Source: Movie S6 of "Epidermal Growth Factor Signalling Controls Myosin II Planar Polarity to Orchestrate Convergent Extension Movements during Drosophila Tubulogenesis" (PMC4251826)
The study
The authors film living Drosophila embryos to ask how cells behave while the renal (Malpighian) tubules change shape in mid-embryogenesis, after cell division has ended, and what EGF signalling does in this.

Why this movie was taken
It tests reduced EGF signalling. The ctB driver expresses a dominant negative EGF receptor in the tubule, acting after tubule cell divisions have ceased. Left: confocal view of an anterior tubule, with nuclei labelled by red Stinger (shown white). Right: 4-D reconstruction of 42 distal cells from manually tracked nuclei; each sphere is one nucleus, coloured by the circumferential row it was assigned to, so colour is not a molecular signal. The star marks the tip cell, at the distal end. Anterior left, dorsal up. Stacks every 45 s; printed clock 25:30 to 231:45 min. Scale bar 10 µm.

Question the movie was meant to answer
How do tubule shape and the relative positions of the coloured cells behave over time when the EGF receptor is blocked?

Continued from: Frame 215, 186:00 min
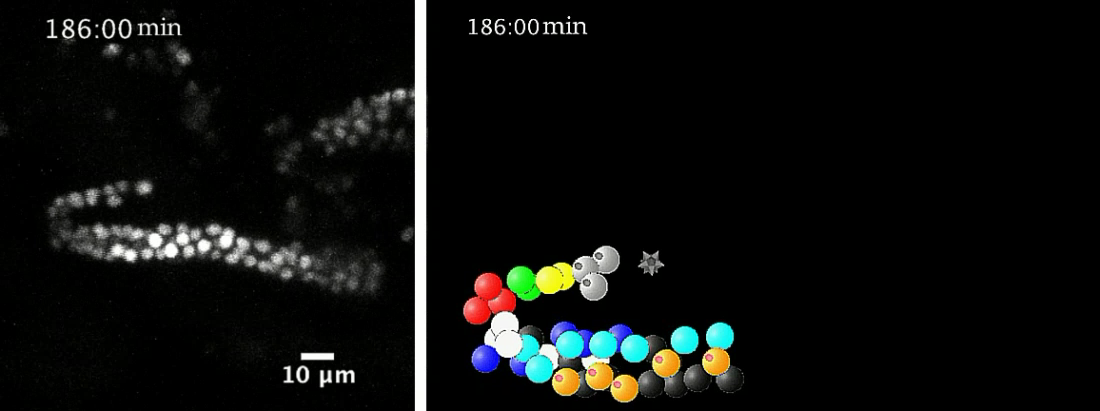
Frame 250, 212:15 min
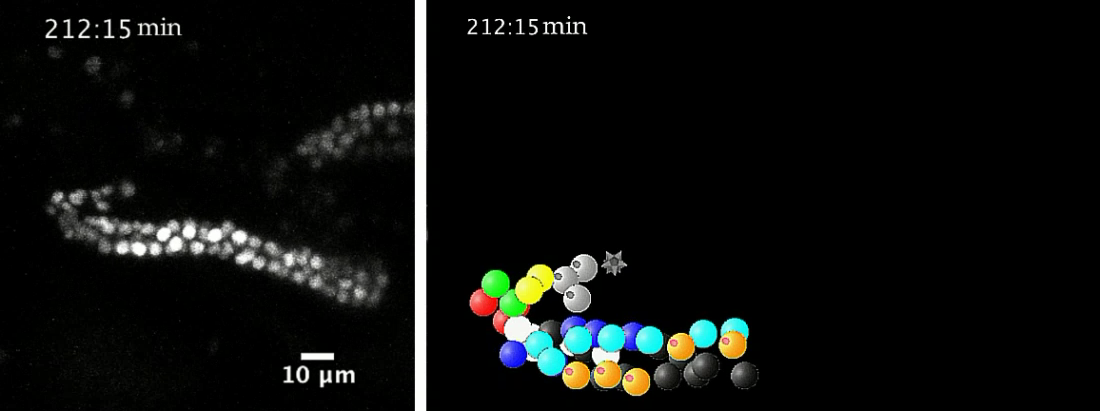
The blocked tubule's two limbs now slide past each other around the bend, much as they did earlier, and its arm shortens by about a quarter instead of extending. First, mostly before about 199 min, cells on the ventral side of the bend retreat posteriorly, further than the limb's posterior end, so the limb is not being stretched this time. The arm then keeps feeding anteriorly, with a surge after about 208 min. Fourth-row cells turn ventrally around the bend and one passes toward the broad limb.

The third row crowds onto the fourth, accounting for most of the arm's shortening, and its pair opens steadily across the tube. The second-row pair also opens, so the see-saw seen before does not explain both. Crowding at the bend probably does, and it is opposite to intercalation. The four distal rows keep their sequence.

In the limb, order is less strict. The two posterior cells of the most proximal broad row rise into line with the neighbouring row, and one comes to sit between two of its cells. This could be limited intercalation, or rotation in projection. The limb keeps its width of about 11 µm, two or three Stinger nuclei across.

The tip cell closes its gap by about a third, mostly before 195 min, then advances with the arm, so it is not drawing the tube out behind it.

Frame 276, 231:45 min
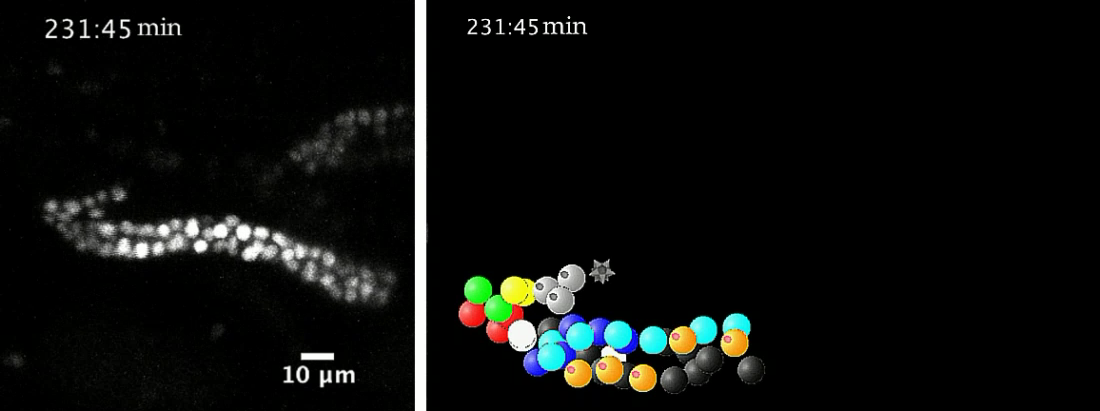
The blocked tubule ends still a hairpin, its limbs sliding past each other again. A cell on the ventral side of the bend retreats steadily, tucking in beside its row-mates. The posterior end of the limb hardly moves, so these bend cells are packing together rather than being stretched. The arm and tip cell then advance, mostly after about 222 min, and third- and fourth-row cells now form the apex, so the bend sits close to the distal end of the tube, with the tip cell only about 23 µm behind it.

The arm moves almost as a block, with little change in length. The second row's pair nearly overlaps while the third row's stays open, so twisting is local, or some cells shift at depth. The most distal row bunches up slightly, without forming a file. The tip cell's gap stops closing.

The distal order of rows survives, and the limb remains two or three Stinger nuclei and about 11 µm across, with one broad row's cell still sitting between those of the next. In this study's control tubule at the same clock time the tube is much longer and thinner, and the tip cell lies roughly 160 µm behind the bend. The comparison fits EGF signalling being needed for orderly, effective intercalation, with some rearrangement still occurring; deeper nuclei are hidden.

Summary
In normal embryos, post-division cells intercalate around the tubule lumen, lengthening and narrowing the tube. With the EGF receptor blocked, this tubule still folds and travels, but elongates poorly. It began as a short, broad crescent (25:30), then bent into an elbow with a slender distal arm (42:00-72:45). The bend led most of the advance, making a hairpin by 99:45. The arm and tip cell caught up in a surge at about 106-116 min, and arm cells fed into the bend. From about 143 to 186 min the broad limb slid posteriorly. Third- and fourth-row cells formed the apex by 231:45.

The limb thinned from about 16 µm across (72:45) to under 12 µm (142:30), then stayed near 11 µm, two or three nuclei wide. The arm roughly doubled in projected length by 142:30, then shortened by about 40%. The distal rows kept their order. The broad rows began as bands across the tube and ended drawn out along the limb, overlapping. Some narrowing and rearrangement therefore occurred, though rotation and hidden depth limit this reading.

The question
Tubule shape changes from crescent to hairpin, as in the control tubule of the same study, so folding does not distinguish them. Elongation does. Between 25:30 and 231:45 the visible path of the control tubule grows roughly threefold, from about 120 to about 400 µm, and its arm thins to about 7 µm. Here it only about doubles, from about 70 to about 135 µm, with more of the tube coming into view, and nearly all of this by 142:30.

The four distal rows remain in tip-to-base sequence at 231:45. Proximally the result is mixed: the two broad rows farthest from the tip are largely side by side at 142:30, but between 186:00 and 212:15 a cell of one moves between cells of the other, and the row next to the arm is split along the limb. That could be limited intercalation or rotation in projection. The movie supports reduced, poorly productive rearrangement rather than none. It is one tubule of each kind, in projection, without membranes.

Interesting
1. The bend still leads the advance (72:45-79:30 and 85:30-105:45). In normal anterior tubules the bend cells respond to Dpp and lead outgrowth, and losing that response stalls the tubule without stopping convergent extension (PMC2941037). Here the reverse seems to hold: extension is poor but the bend still advances, so the two may be separable. Movement: confident; independence: tentative, since the block may be incomplete. Test: image a Dpp response reporter in blocked bends.

2. Cells at the apex are replaced: third- and fourth-row cells hold it at 231:45, where more proximal rows did earlier. Normal bend cells stay for a time and later move proximally (PMC2941037), but the bend shifts distally when tip-cell anchorage is lost (PMC3898071). A blocked tubule may be too short to keep its bend central, or its anchor may be weak. Turnover: fairly confident; cause: a guess. Test: photoconvert apex cells in control and blocked tubules.

3. The tip cell's gap from the nearest tracked cell grows from about 11 to 22 µm by about 80 min, then falls to about 6 µm by 231:45. The surge and sudden stop at 106-116 min resemble the tip cell's known release from one alary muscle and capture by the next (PMC3898071). Projected change: confident; cause: uncertain. Test: label the muscles and tip-cell membrane, and ablate the tip cell, in control and blocked tubules.

